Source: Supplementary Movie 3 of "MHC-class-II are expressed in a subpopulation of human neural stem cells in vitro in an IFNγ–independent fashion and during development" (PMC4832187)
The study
The authors compare the immunogenicity of human neural stem cells from embryonic/fetal tissue with that of human mesenchymal stem cells from umbilical cord and from paediatric adipose tissue. One test is to add T cells from unrelated blood donors to the stem cells and film the co-culture.

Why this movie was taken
It is the co-culture with adipose-derived stem cells (ADSCs); the companion movies show neural stem cells. ADSCs were seeded in 12-well plates (about 25,000 per well) as a semi-confluent monolayer, and 500,000 post-adherent human T lymphocytes (over 98% pure) were seeded on top. Single panel, greyscale transmitted light, apparently phase contrast, with no fluorescent marker. Inverted microscope with temperature and CO2 control. One image every 10 s for about 10 min by the legend (the 55 frames here span about 9 min); playback 5 frames per second. The delay between adding T cells and the first frame is not given. No clock or scale bar.

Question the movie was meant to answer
How do the T cells and the ADSCs behave when cultured together, and does either change in position, contacts or shape over the recording?

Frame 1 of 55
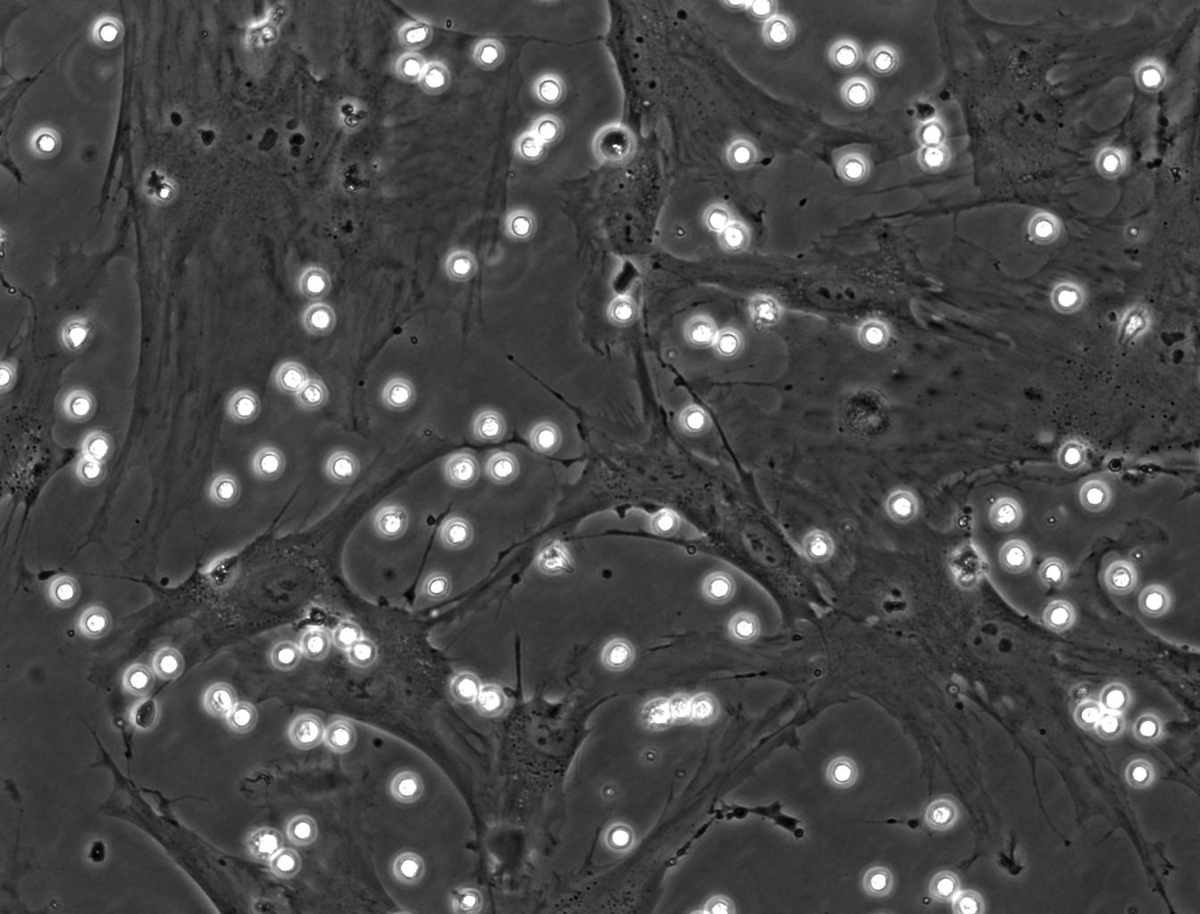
Two human cell populations from unrelated donors share this dish. The adipose-derived stem cells are adherent stromal cells, spread into thin sheets and drawn-out processes that meet neighbours and leave bare plastic between them; the long parallel striations in the broad cells are probably actin stress fibres holding them under tension. The T lymphocytes sit on top, small, thick and therefore phase-bright.

In other systems, a T cell that engages integrin ligands or chemokine flattens, polarises and crawls, scanning surfaces with its receptor for peptide–MHC. Recognition of foreign MHC can stop it and make it spread against the target. Mesenchymal stem cells typically carry MHC class I but little class II or costimulatory ligand, so how strongly they engage allogeneic T cells is an open question. Ten minutes can reveal crawling, arrest or early contact, but not proliferation.

At the start, nearly all T cells are still round, singly or in twos to fours, over both stem cells and open gaps, with no obvious overall preference. Round shape suggests they are loosely attached and unpolarised; a few are irregular, perhaps beginning to spread or in poor condition. The stem cells remain well spread, without general retraction or blebbing. Touching cells may simply have settled together, so one frame cannot establish recognition.

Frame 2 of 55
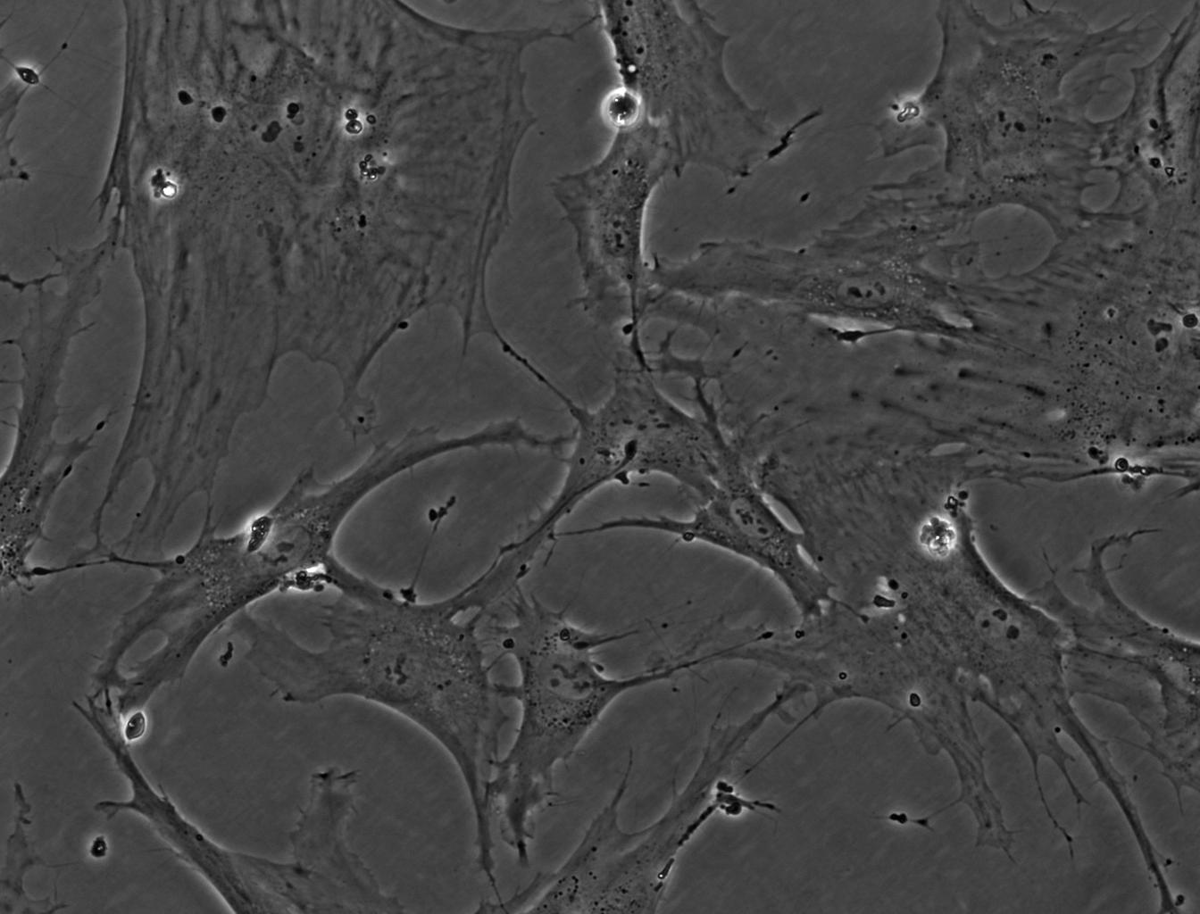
The stem cells are now seen without T cells: every round lymphocyte, on stem cells and in gaps alike, is gone. No crawling, killing or uptake could clear a whole population in one 10 s interval, so the two frames are probably not consecutive. Either the lymphocytes were washed off, or this view predates their addition; the frames do not say which, so it cannot be read as loss or rejection.

The stem cells support a break in time. The network is recognisably the same, yet nuclei and margins have shifted by about a T-cell diameter, and lamellae have been redrawn around several gaps. Stromal cells usually need tens of minutes or more for actin-driven protrusion and retraction on that scale. They remain spread and connected.

As a correction, frame 1 may not start the continuous series, and at least one irregular granular body I grouped with T cells appears in both frames, so it is probably a dying cell or debris on the monolayer.

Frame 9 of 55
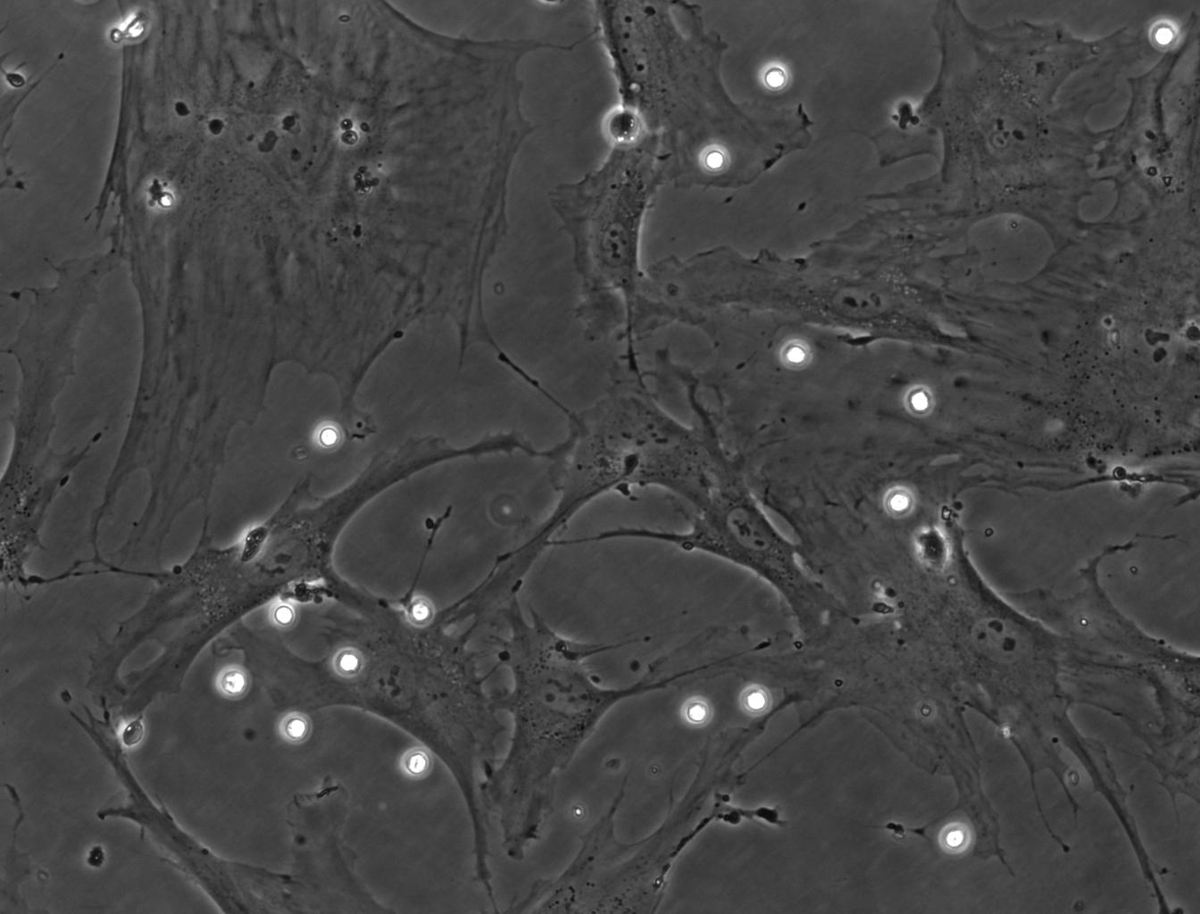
The T cells have now joined the stem cells, about 17 of them appearing together at frame 4. This supports the reading that frames 2 and 3 show the monolayer before addition (a companion neural-stem-cell recording likewise opens with bare stem cells before lymphocytes arrive), in which case frame 1 is probably a preview of a later moment.

Up to frame 7 nearly all the lymphocytes stream the same way, by about half a cell diameter every 10 s. By frame 8 many have jumped a further one to two diameters in one step, and the stem cells' ruffles have changed more than in any neighbouring interval, so some time is probably missing there. The drift then almost stops. Several T cells are lumpy at first and round by frame 8, and none shows a clear leading edge. Shared direction and absent polarity argue for passive transport, probably by currents left from adding the cells, rather than crawling or chemotaxis.

Two T cells that had drifted to within a diameter of each other then part, so nothing bound them. One cell beside a stem-cell margin barely moves while its neighbours travel, and another comes to rest beside a stem-cell process. Integrin tethering or simple physical lodging could hold them; neither visibly spreads, so recognition is not shown. The stem cells remain spread, without general retraction or blebbing.

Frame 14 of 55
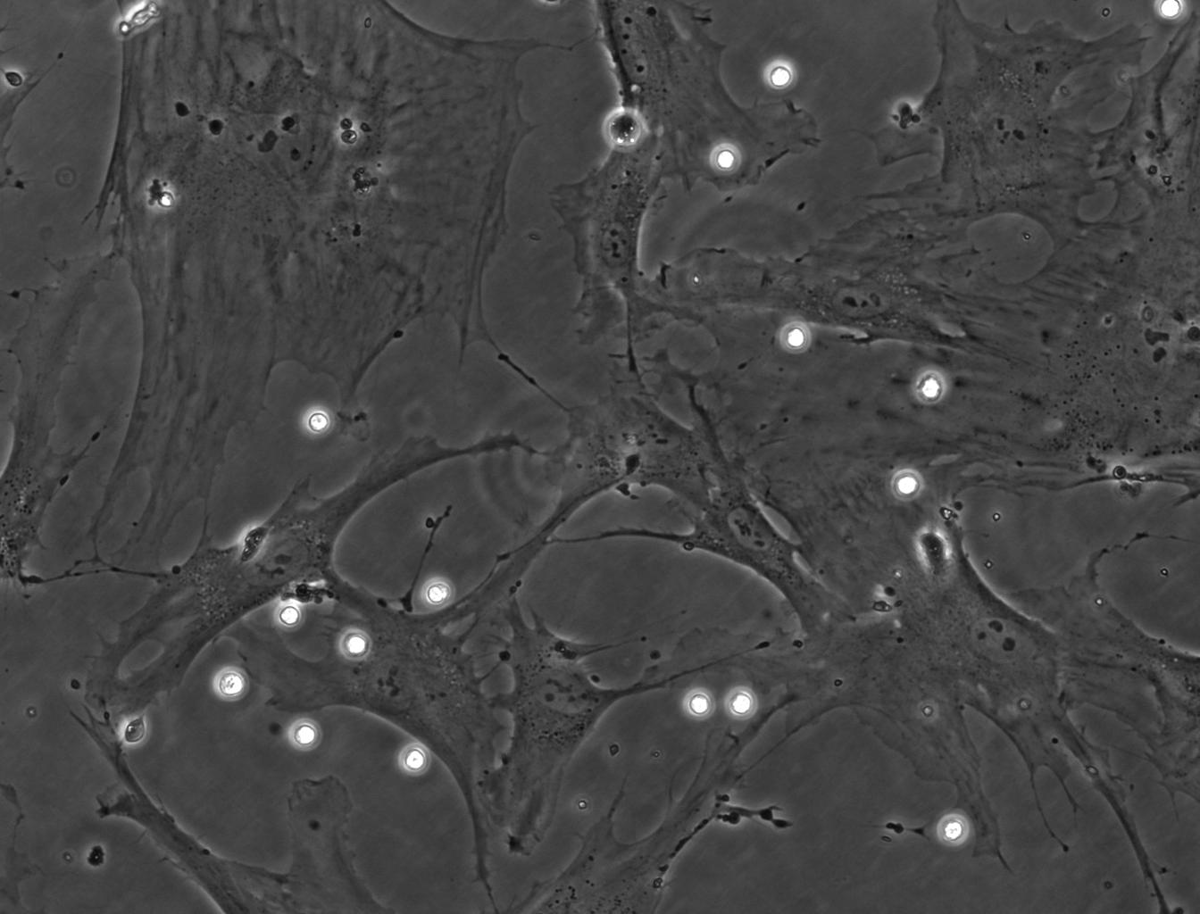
Most T cells have lost their strong shared drift and now shift individually, usually by less than one cell diameter in about 50 s. Many still edge the same way, but others diverge, and two neighbours over a gap draw closer without touching. The currents have probably weakened, leaving slow eddies, although the pace would also fit early crawling. Round outlines with no clear leading edge or tail mean that active motility is not established.

Adhesion remains weak or patchy. One T cell slides off the end of a stem-cell process into the adjacent gap, so that contact did not hold, while a few others, including one at a stem-cell margin, stay almost still. None flattens against a stem cell as an arrested, spreading T cell would.

The stem cells keep their overall positions but remodel their edges: in the lower gap, a dark, ruffled margin smooths into a broad lamella, probably through actin-driven ruffling and spreading. No T cell touches it, so this looks like ordinary stromal activity. Such quick changes weaken lamellar redrawing as evidence for the earlier time break.

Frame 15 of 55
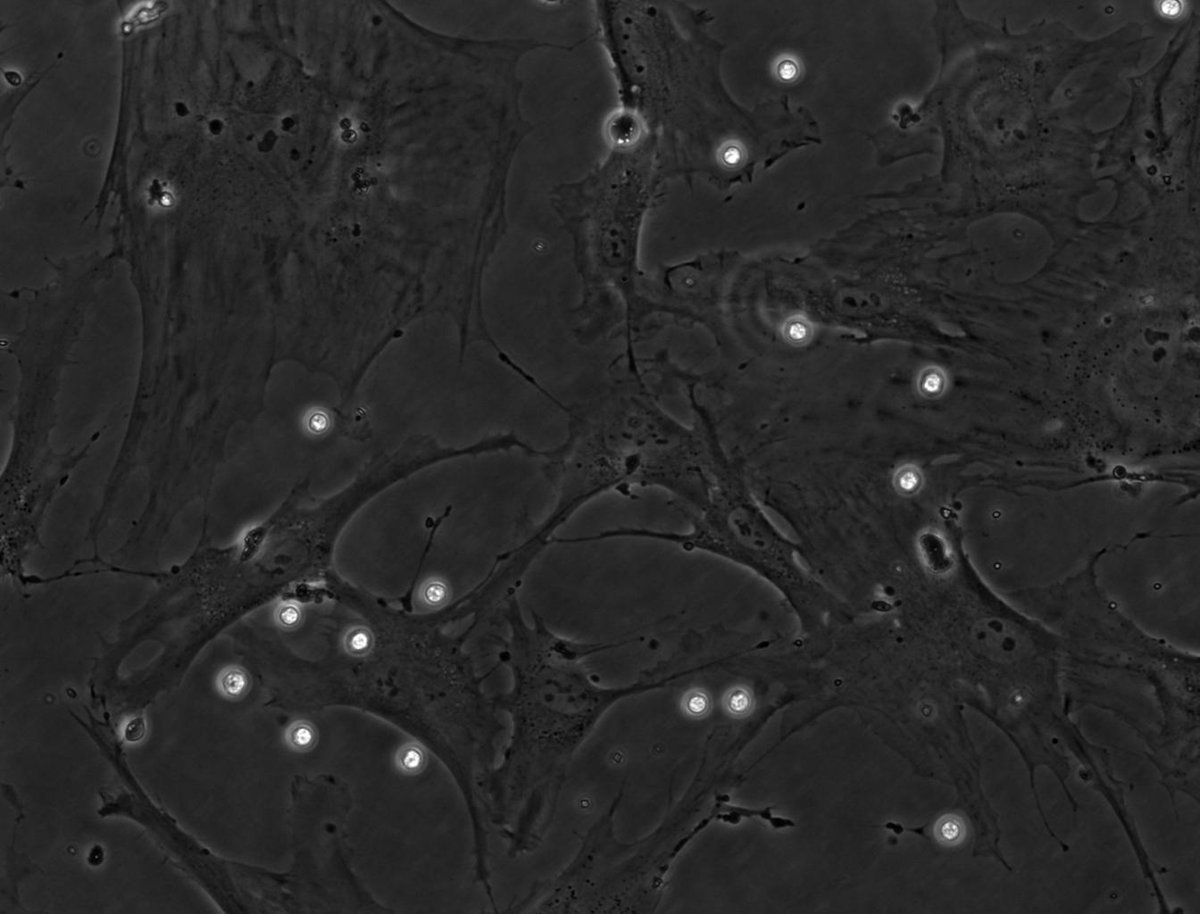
The T cells are still only loosely settled on the monolayer. Over this interval most shift by less than a third of a cell diameter, the fastest by about half, and neighbours move alike: those over and beside the large striated stem cell edge one way, while the close pair over the gap shifts slightly in another direction with its spacing unchanged. This local coherence probably reflects weak eddies rather than T cells steering themselves, and the pair's earlier approach has not become contact. The T cell lodged at a stem-cell margin stays almost still, again without spreading.

T-cell interiors now look mottled, but the whole field dimmed at once, so this is detail released from overexposure, not activation or damage. Their outlines remain round, without a leading edge or tail.

The stem cells keep their nuclei, main processes and connections in place. A ragged lamellar margin beyond a nearby T cell looks more ruffled, probably routine actin turnover; one interval cannot tie it to the T cell.

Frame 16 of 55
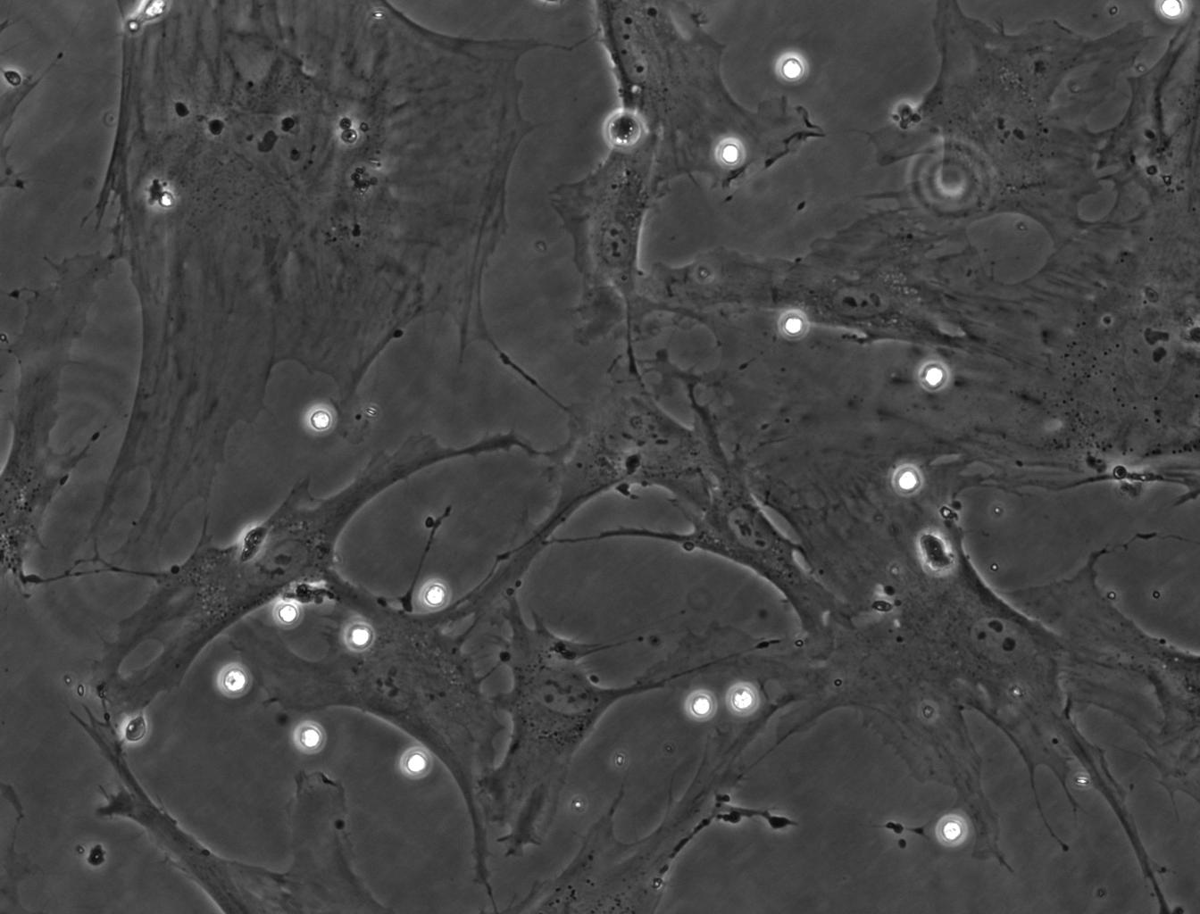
The T cells remain loosely settled, moving at most about a third of a cell diameter without visibly spreading or polarising. The close pair over the gap shifts together with its spacing almost unchanged, as shared flow would produce. Over the large striated stem cell, two T cells move in partly different directions while a third stays nearly still, so any current is local or adhesion is uneven. Strong out-of-focus rings newly sharp above a stem cell probably mark a T cell or particle still suspended in the medium. The T cells' mottling disappears as overall brightness returns, confirming it was an exposure effect.

The stem cells remodel faster than the T cells travel. The ragged lamella near one T cell thins, leaving its dark ruffles more isolated, probably by partial retraction or folding. Elsewhere a dark-edged lamella flattens and smooths, and another margin gains a ruffle, both without an obvious T-cell contact. This favours ordinary actin turnover over a response to lymphocytes.

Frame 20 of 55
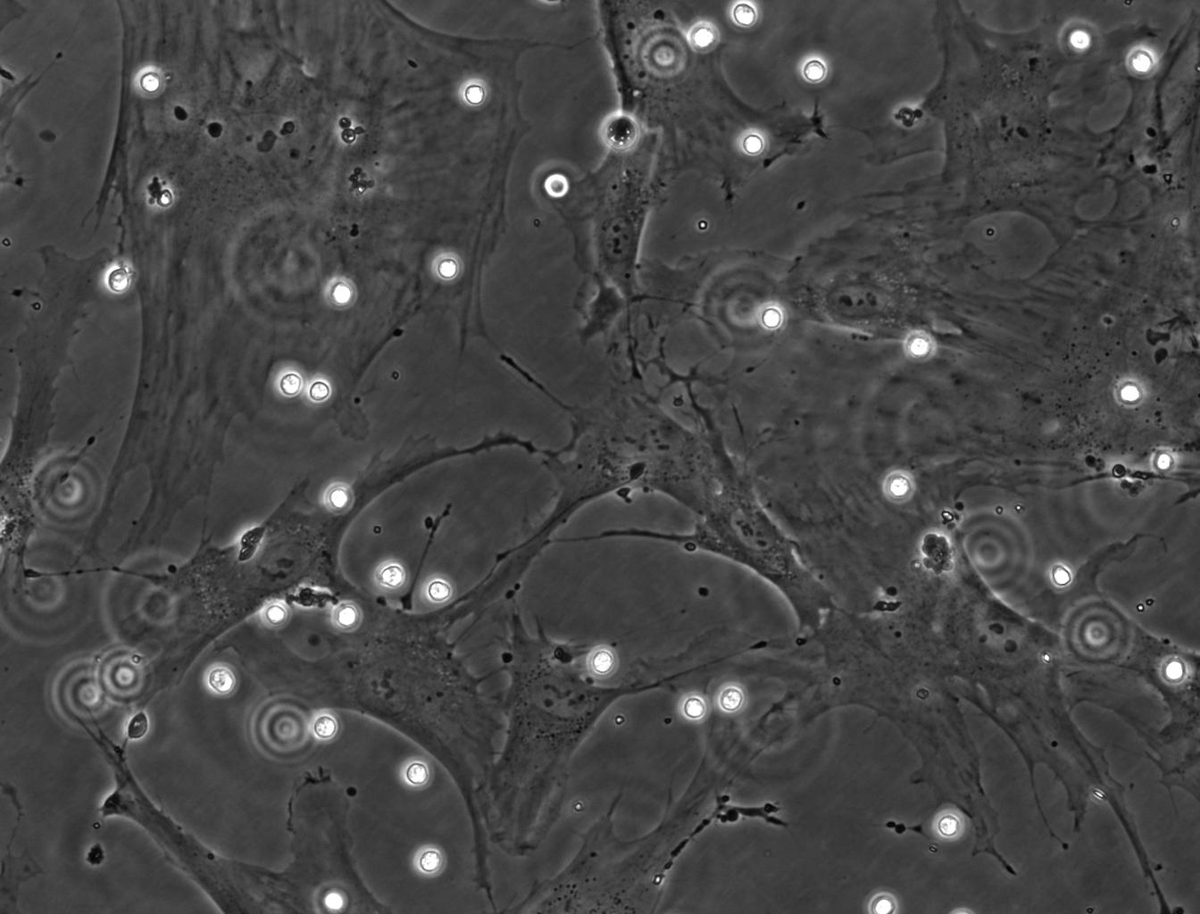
More T cells are settling out of the medium onto the stem cells, and their passive arrival accounts for most of the change. The suspended object above a stem cell sharpens over about 30 s into a round, bright lymphocyte, confirming it was a sinking T cell.

At frame 20 the in-focus lymphocytes roughly double at once, over stem cells and gaps alike, with many more still blurred above them. Proliferation or crawling could not supply them in 10 s; a time break or a second addition is likely. The resident T cells mostly lie within about a diameter of their earlier places, and the close pair persists, so they were not strongly stirred. Newcomers are round, except one at the left-hand stem cell's margin that bears a short pointed tip, and a touching pair over the striated stem cell need not mean recognition.

Stem cells change little before frame 20, then several lamellar margins differ together, including a smooth lobe replaced by a ragged edge, at least as much as they changed over the previous 100 s or so. This favours missing time, probably minutes rather than seconds, with ordinary actin remodelling during it, over an instant response to T cells.

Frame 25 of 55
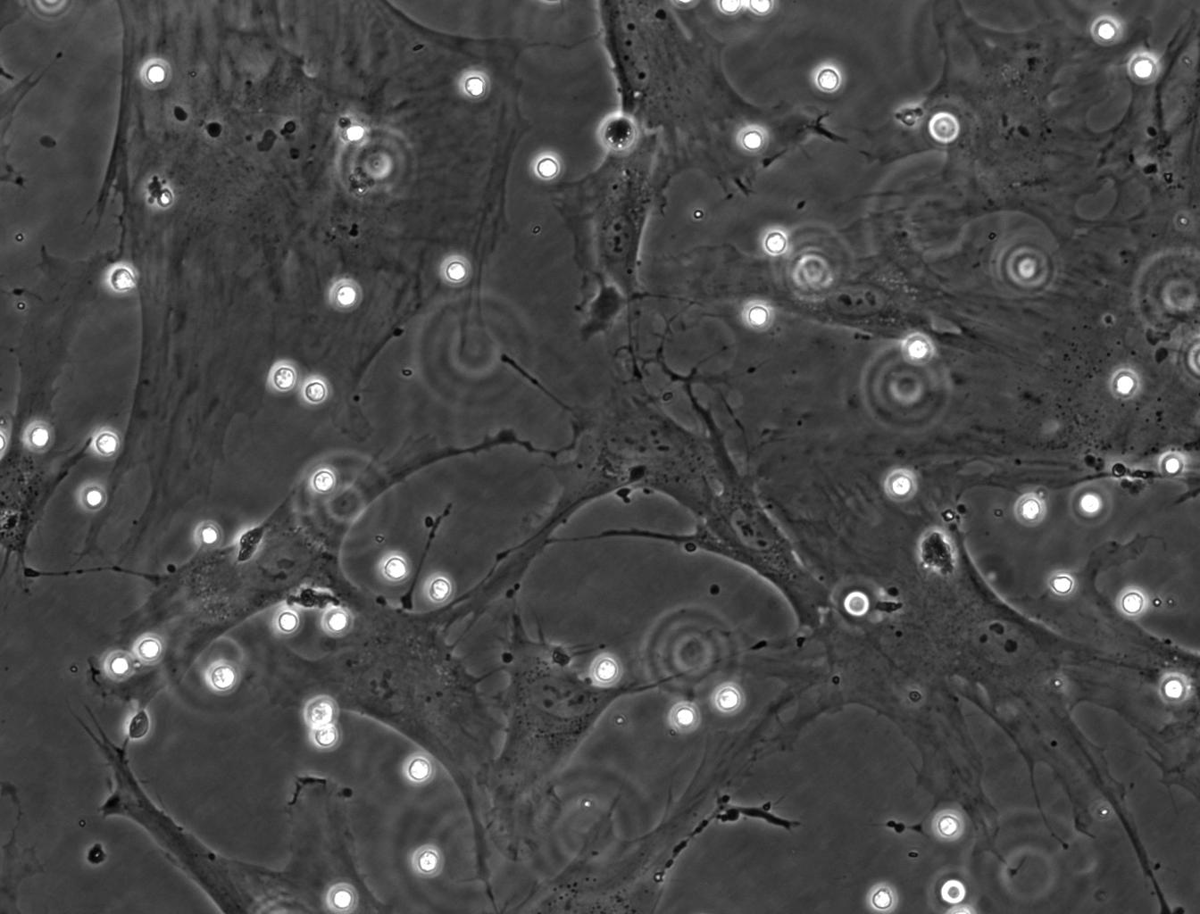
Gravity is still delivering T cells faster than adhesion or crawling rearranges them. Suspended lymphocytes sharpen one after another as they reach the monolayer, typically over 10 to 30 s, and others follow still blurred. Between frames 24 and 25 many more arrive or change position at once, suggesting another, shorter gap in the recording.

Two newcomers land near the tip of a stem-cell process and stay there. Another settles against a resident T cell beside a stem-cell margin and remains touching through frame 25, a contact made by sedimentation. The earlier close pair persists without joining. Two T cells flanking a granular body converge by about a diameter; uniform flow would not do that, but eddies or early crawling could.

The first active-looking T cell lodges at the left-hand stem cell's margin. It draws out a pointed tip toward that cell at frame 24 and has mostly gathered it in by frame 25, without leaving its place, probably a brief actin protrusion from a tethered cell. Nearly all others stay round, so spreading or arrest on a target is not shown.

The stem cells stay spread. The process tip near the newcomers gains a dark ruffle, but a lamella with no T cell touching it folds into a dark, angular rim too, favouring routine actin remodelling over a response to contact.

